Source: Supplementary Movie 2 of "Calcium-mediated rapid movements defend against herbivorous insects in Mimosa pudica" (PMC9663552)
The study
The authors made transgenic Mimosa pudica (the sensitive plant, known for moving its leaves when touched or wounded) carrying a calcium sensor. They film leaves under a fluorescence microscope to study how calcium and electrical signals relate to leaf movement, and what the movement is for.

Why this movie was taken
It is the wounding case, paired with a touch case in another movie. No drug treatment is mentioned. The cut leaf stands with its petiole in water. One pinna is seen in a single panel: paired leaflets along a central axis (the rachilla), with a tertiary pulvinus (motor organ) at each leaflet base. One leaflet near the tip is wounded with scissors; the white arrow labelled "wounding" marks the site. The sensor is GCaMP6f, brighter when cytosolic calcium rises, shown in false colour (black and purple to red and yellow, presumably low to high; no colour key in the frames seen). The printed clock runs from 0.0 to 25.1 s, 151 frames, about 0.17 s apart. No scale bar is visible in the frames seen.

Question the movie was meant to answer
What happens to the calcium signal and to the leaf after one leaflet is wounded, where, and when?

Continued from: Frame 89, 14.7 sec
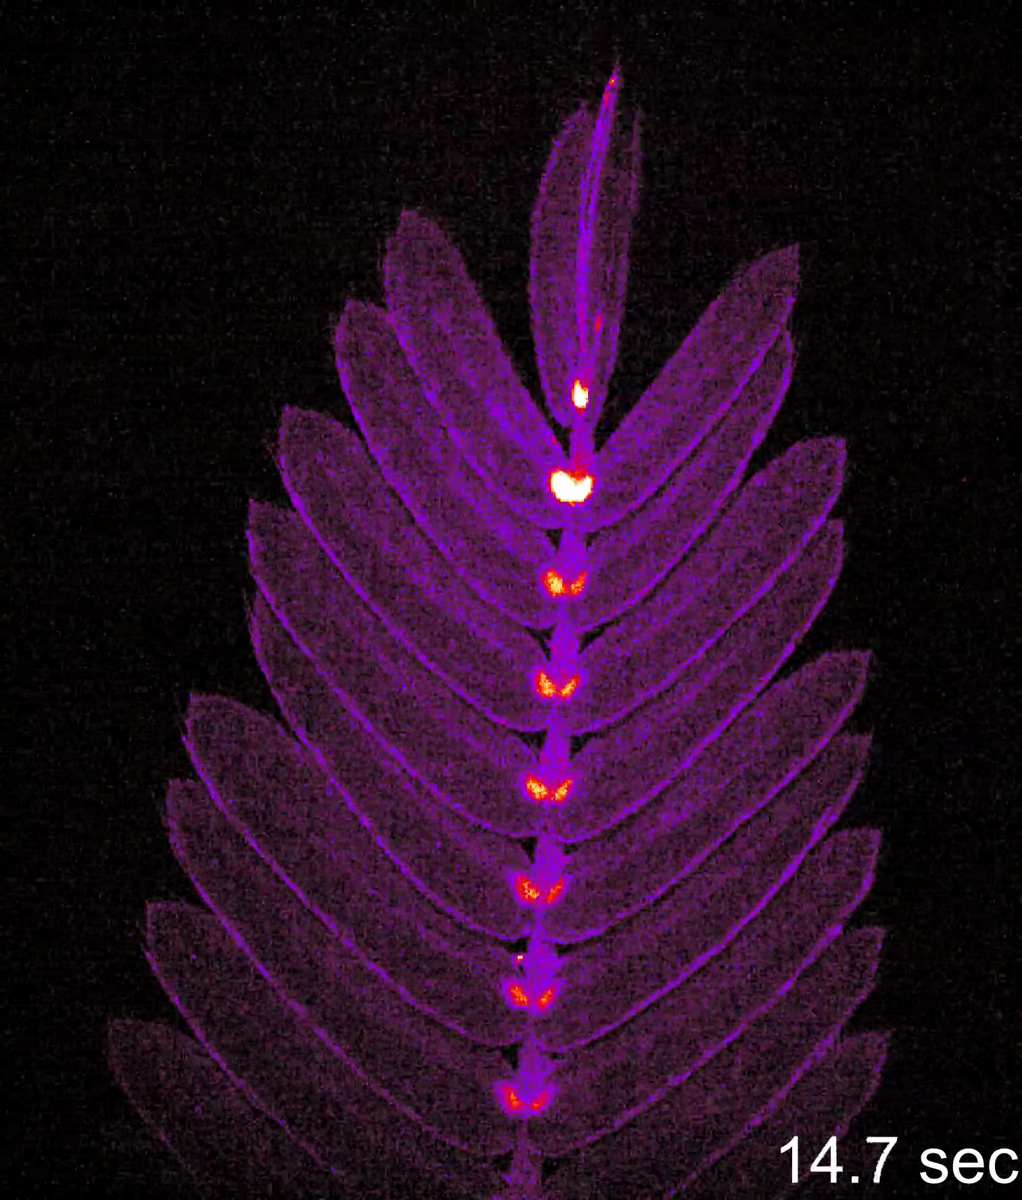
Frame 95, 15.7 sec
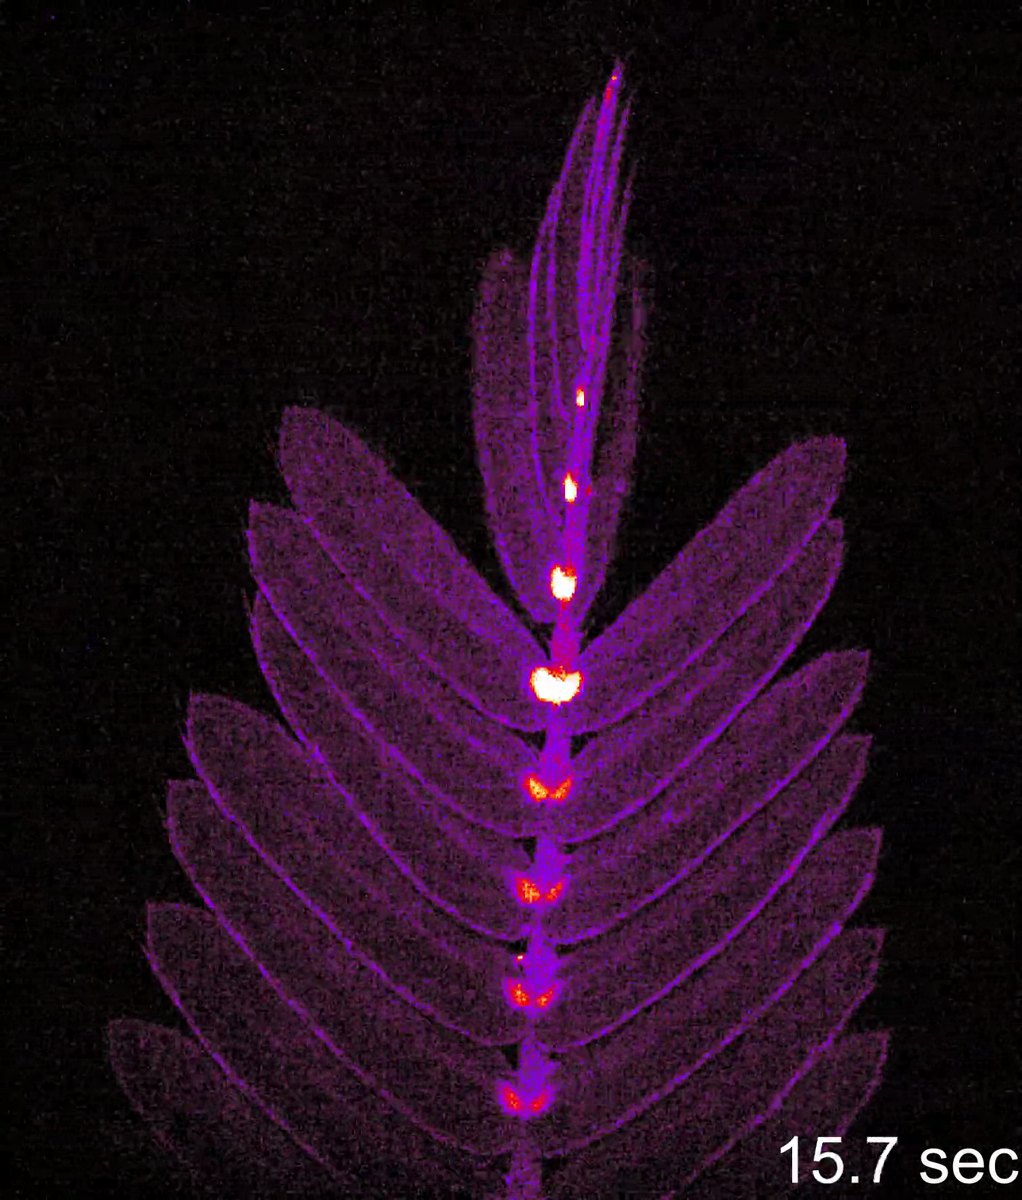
The wound response keeps travelling basally at a steady pace, with the motor organs firing pair by pair. The third pair's leaflets lift at 14.8 s and are nearly together by 15.2 s. The fourth pair's pulvini saturate at 15.2 s with their blades still spread, then lift by 15.3 s. The fifth pair's saturate at 15.7 s, still open, while more basal pairs keep their resting glow. Each step takes about 0.5 s, without slowing or fading, which supports a signal renewed along the rachilla over one simply spreading from the cut.

In each of these pairs, GCaMP6f rises about one frame before visible lifting where both are caught, and most of the closing then takes only about half a second, fitting calcium-linked turgor loss. The flash contracts to a small spot as each pair folds, probably through both calcium clearance and hiding of the upper motor cells. The rachilla between the fourth and fifth pairs brightens at about 15.5 s, one frame before the fifth pair fires and after the fourth's flash has begun to shrink. Glare should be strongest with the flash itself, so a calcium rise travelling in the rachilla is more likely, though light from the lifting blades may add to it.

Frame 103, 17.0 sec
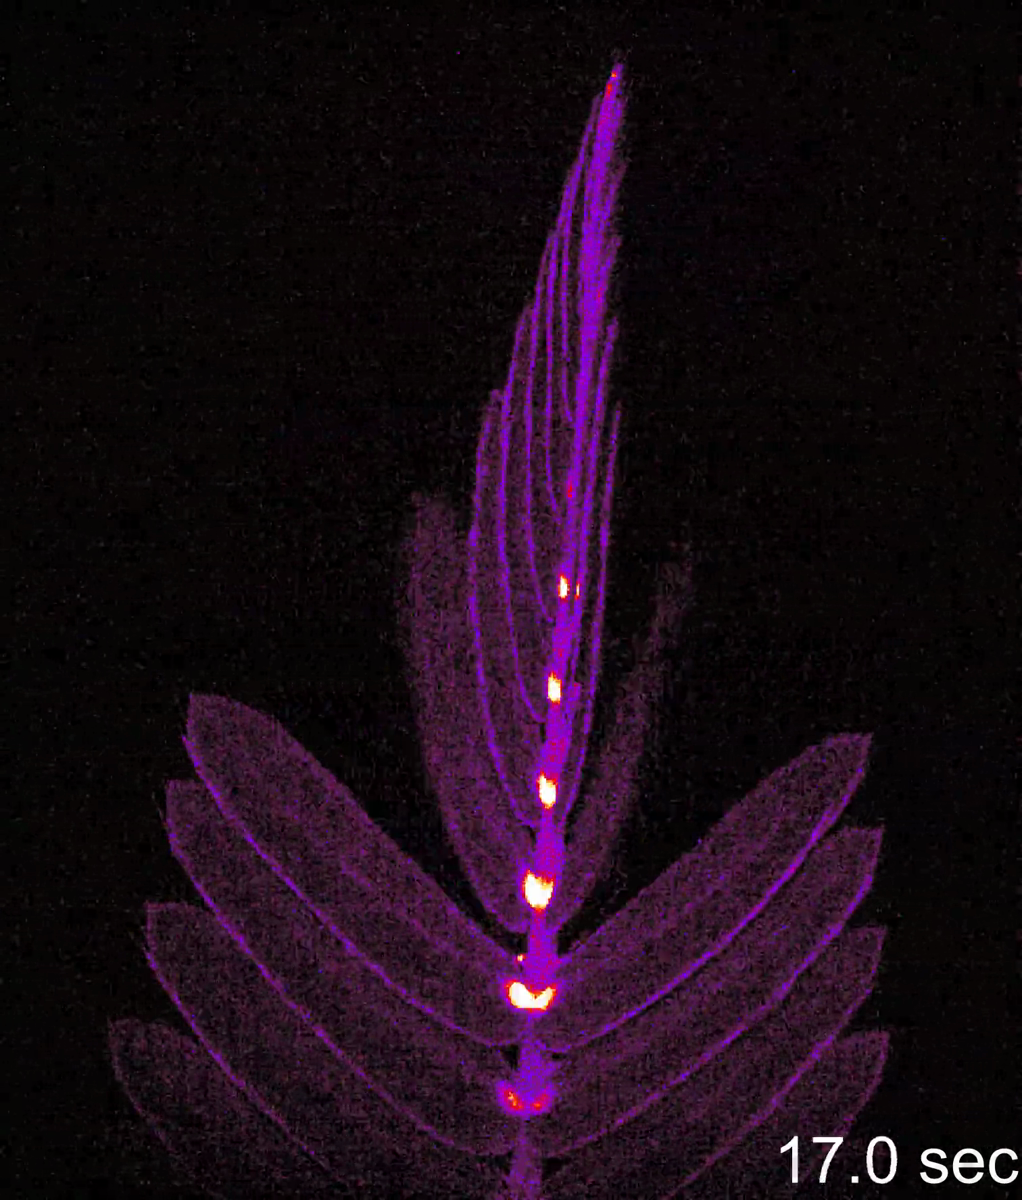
The wound response has recruited three more pairs toward the leaf base without weakening. The sixth pair's pulvini saturate by 16.2 s and its leaflets lift at 16.3 s. The seventh pair is at rest at 16.5 s, but at 16.7 s its pulvini saturate and its blade tips are already beginning to blur upward, so here the lead of calcium over bending is too short to resolve. The eighth is saturated with open blades at 17.0 s, and the ninth remains at rest. At about 0.3 to 0.5 s per pair, the front is at least as fast as before, as expected if each stretch of rachilla regenerates the signal.

Although only one side was cut, both pulvini of each pair fire within a frame of each other, and the blades show no clear GCaMP6f rise. This suggests that the signal runs in the central axis and branches into both motor organs.

Tipward, the flashes fade in firing order, each after about 2 s: the second pair's spot is gone by about 16.2 s and the third's nearly so by 17.0 s. Both fall below their own resting glow, so part of this loss must be motor cells turning or being covered, with calcium clearance probably adding to it. The leaflets stay shut because turgor has probably not recovered.

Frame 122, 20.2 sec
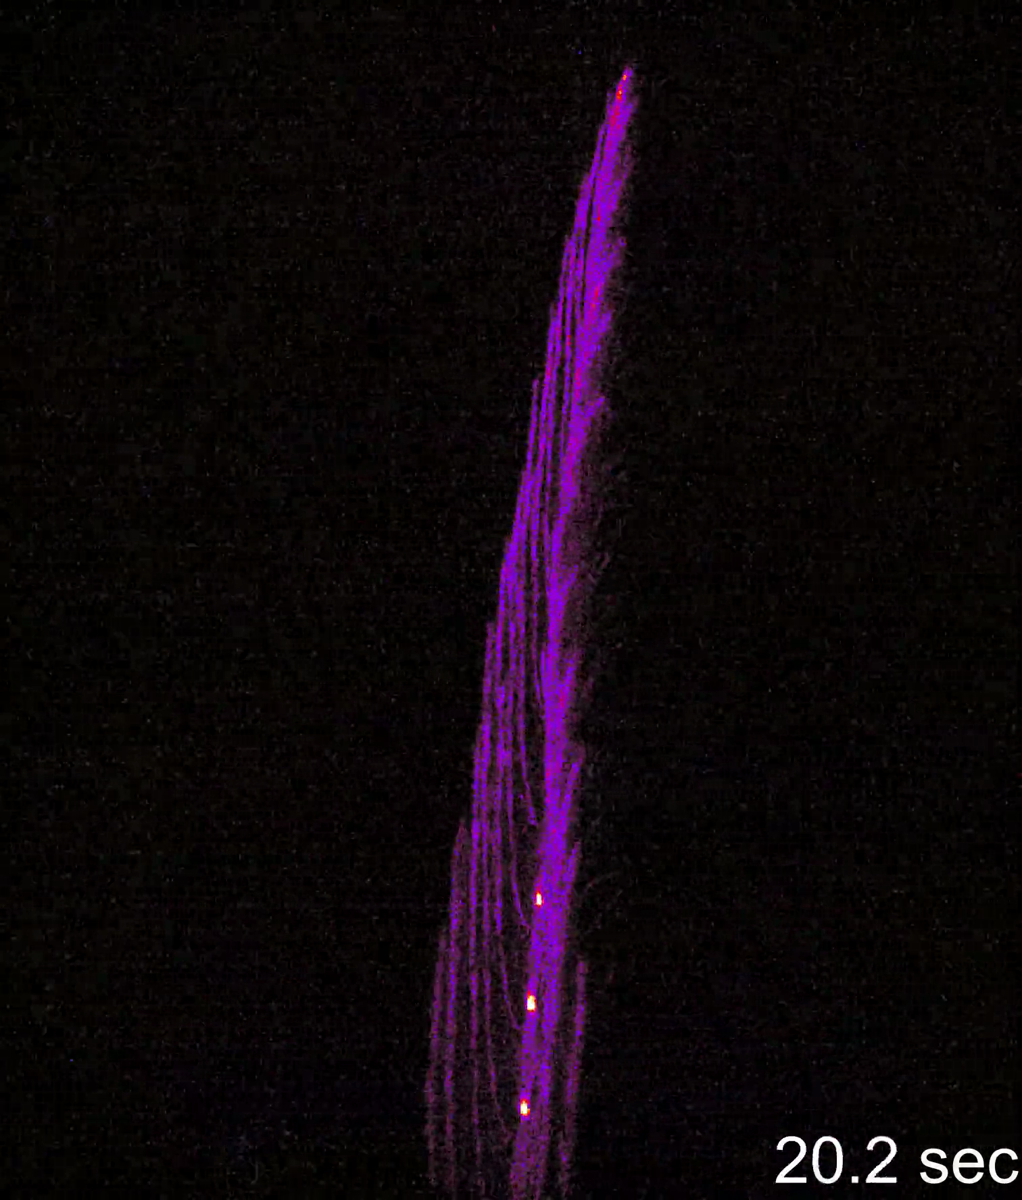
The wound response has now closed every leaflet pair in view, and the front has moved basally beyond the frame. The ninth pair's pulvini saturate at 17.5 s, just as its blades begin to blur, and those leaflets are clearly lifting at 17.7 s. At least three more pairs, whose pulvini lie out of view, fold in turn between about 18.0 and 19.9 s. The signal has therefore crossed the whole visible rachilla without dying out, though calcium in those last motor organs cannot be checked.

Behind the front, the fourth, fifth and sixth pairs lose their bright GCaMP6f spots in firing order, after about 2.8, 3.3 and 3.6 s, so the visible spot lasts longer toward the base. Only the seventh to ninth remain. Each lost spot drops below that pair's own resting glow, so motor cells must be hidden by folding and by the next leaflets packing over them. Calcium is probably also being pumped out or into stores, but the fading cannot be read as clearance alone.

The leaflets stay shut as the signal disappears, so sustained high calcium is probably not needed to hold them closed; lost ions and turgor probably do that. Folding all these leaflets may make the damaged leaf harder for a herbivore to eat.

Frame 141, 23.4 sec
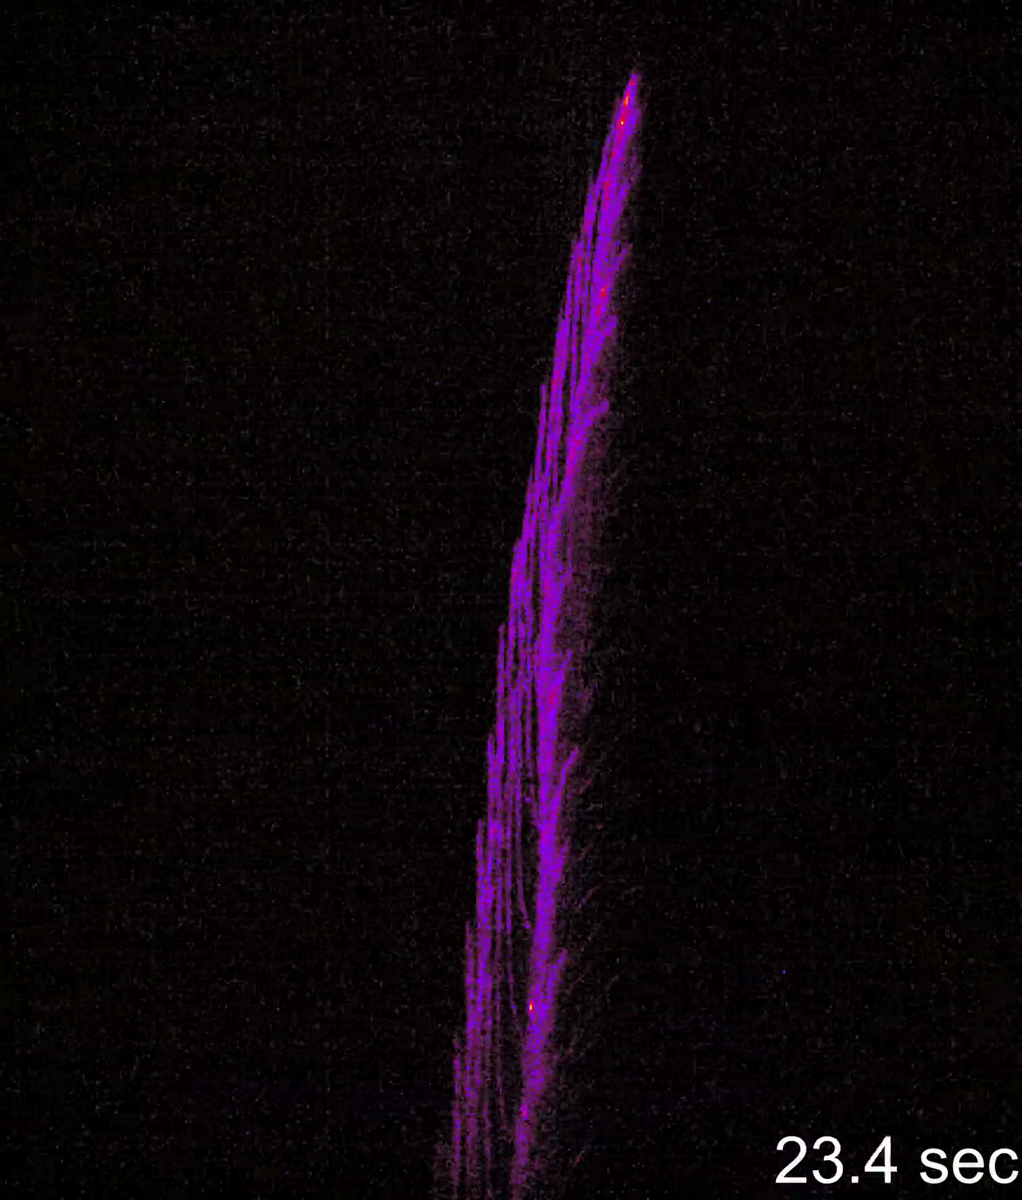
The wound response is running down in view: the last bright motor organs fade while the leaflets finish packing together. The seventh pair's GCaMP6f spot fades by about 21 s, roughly 4 s after its flash. The ninth's is almost gone by 23.4 s, about 5 to 6 s after its flash, and the eighth's has shrunk to a faint point after more than 6 s. Each flash rises within a frame or so but takes seconds to disappear, as expected if channels open abruptly and pumps then remove calcium slowly.

Hiding complicates that reading. Lost spots fall to the level of the surrounding rachilla, below the resting glow of the same pulvini, so the curled motor cells must be partly turned away or covered. These basal pairs stay visible longer than the more tipward ones, which may reflect weaker covering by later leaflets as much as slower calcium clearance. The ninth fades slightly ahead of the eighth, so firing order does not strictly set the end.

More blade tips swing in from below until about 22 s, so the signal probably continued basally out of view. No closed leaflet reopens and no second wave appears, consistent with slow turgor recovery.

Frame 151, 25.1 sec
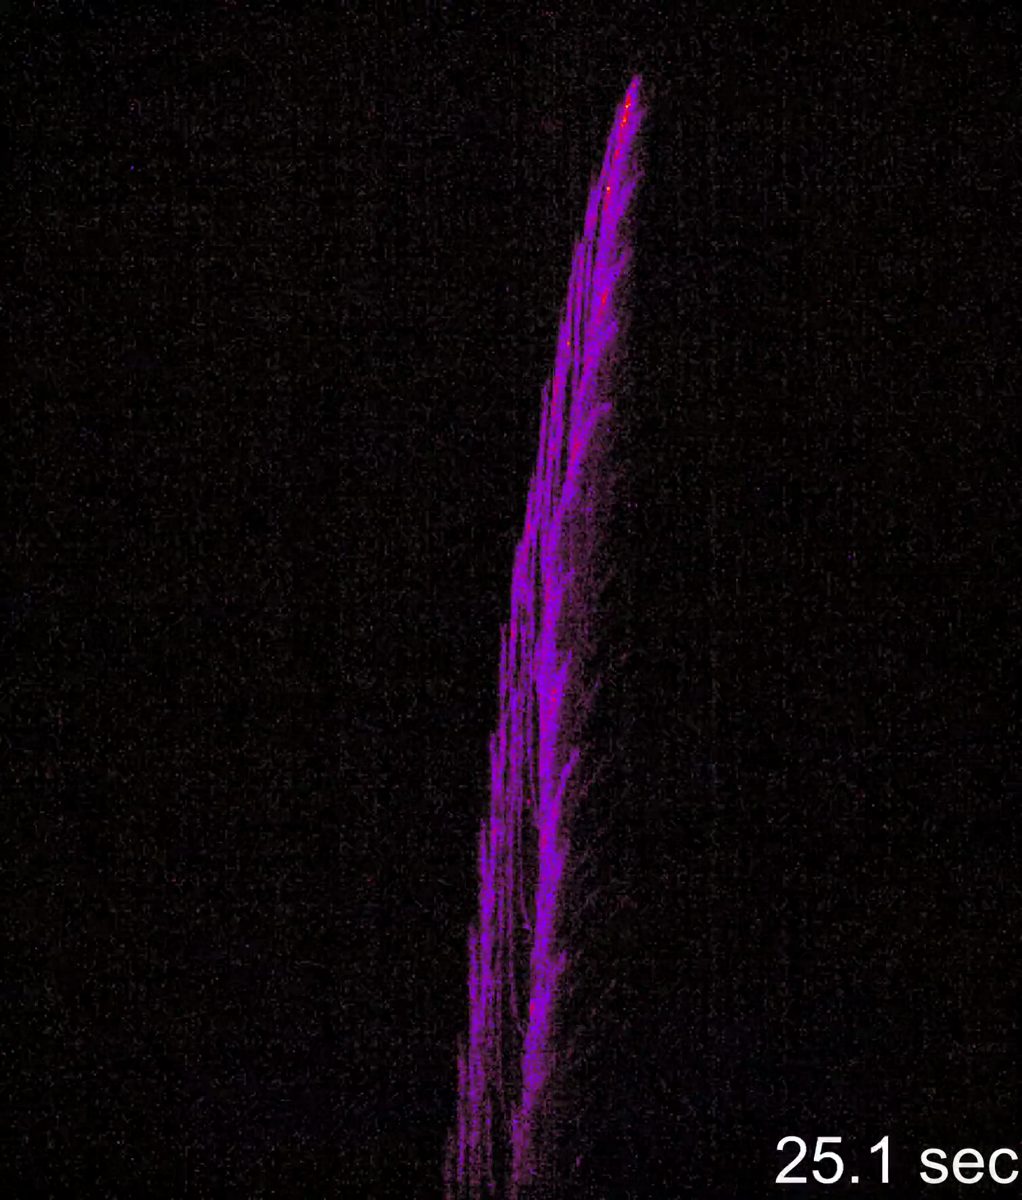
The wound response has ended in view: the last motor-organ signal fades while the whole visible pinna stays closed. The eighth pair's small GCaMP6f spot is still bright at 23.7 s, dims at 23.9 s and is barely above the surrounding rachilla from about 24.2 s, leaving only a trace that merges with it by 25.1 s. It therefore lasted roughly 7 s after its flash. Calcium has probably been falling in its motor cells. However, the spot ends below the glow this pulvinus had at rest, so the packed, curled tissue also hides part of it and a return to resting calcium cannot be confirmed.

Faint specks among the folded blades near the tip flicker without spreading, so they give no evidence of a second wave. No leaflet reopens, so closure outlasts the visible calcium flash. This fits calcium as a brief trigger, with lost ions and turgor keeping the leaflets shut, although this movie shows only that calcium precedes bending, not that it causes it.

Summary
Each leaflet of the Mimosa pinna is held open by a tertiary pulvinus. From other work, excitation makes its upper motor cells lose ions and water, with calcium thought to couple the two (PMC7284940). At rest (0-4 s) the leaflets were open and the pulvini glowed steadily. The scissors began cutting one tip leaflet at about 4.0 s and the bite was clear by 4.3 s. GCaMP6f saturated in the terminal pulvini at 5.0 s, in the same frame as the whole pinna jerked, and both terminal leaflets folded by about 6.7 s. The response then paused. The second pair's pulvini flashed at 14.0 to 14.2 s, and the third to ninth pairs followed toward the leaf base by 17.5 s, about one pair every 0.5 s. Undiminished advance, with slight rachilla brightening moving with the front, suggests a self-renewing signal in the rachilla. All visible leaflets had closed by about 20 s, with more tips swinging in until 22 s. The last calcium spot had nearly vanished by 24.2 s, yet nothing reopened by 25.1 s, probably because lost turgor had not recovered.

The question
Wounding one leaflet was followed by large calcium rises in pulvini on both sides of the rachilla, first in the terminal pair and, about 9 s later, successively toward the leaf base. In most visible pairs calcium rose about one frame before the leaflets bent; in the seventh and ninth both began within the same frame. A faster companion film of the same study shows a lead of about 0.1 s, which explains this. The movie answers what, where and when clearly for the nine visible pairs: 5.2 s shows the local response, 14.7 and 17.0 s show saturated pulvini beneath still-open leaflets, and 25.1 s shows complete closure. Alone it answers only partly how the signal travels and whether calcium causes bending. Companion films help: in one, a calcium rise and a spike-like surface potential change travel together down the rachilla, and in a lanthanum-treated leaf the filmed pulvini neither flash nor bend after wounding. That supports a need for calcium entry, though lanthanum may also block the signal before it arrives.

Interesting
First, the pause between pairs one and two suggests two triggers. The early closure is probably a touch response to the scissors, since the flash coincided with the jerk. The later wave probably began when a slow wound signal reached the rachilla. In a companion film, calcium crept along the cut leaflet's vein for about 15 s before the pulvini fired. In the touch film, however, the wave ran on to the second pair after only about 1 s and then took 0.3-0.4 s per pair, so why touch stayed local here is unknown. I am confident of the pause, less so of its cause. A contact-free laser wound with electrodes on the rachilla would test this.

Second, no clear calcium wave crossed the open blade before it folded, but the cut flap brightened and a bright point stayed at the cut tip. The rachilla brightened just before several pairs fired and after the previous flash had peaked, which argues against glare. The conducted signal is therefore probably electrical and calcium together, amplified in the pulvini. Confidence is moderate, because the rachilla change is small and lifting blades may add light.

Third, visible spots lasted about 2 s in the second and third pairs, 3-4 s in the fourth to seventh and 5-7 s in the last two. They ended below the resting glow, so hiding by folded tissue contributes and the durations do not measure calcium clearance. Imaging mechanically restrained leaflets with a ratiometric sensor would separate the two and also resolve whether the resting glow is calcium.

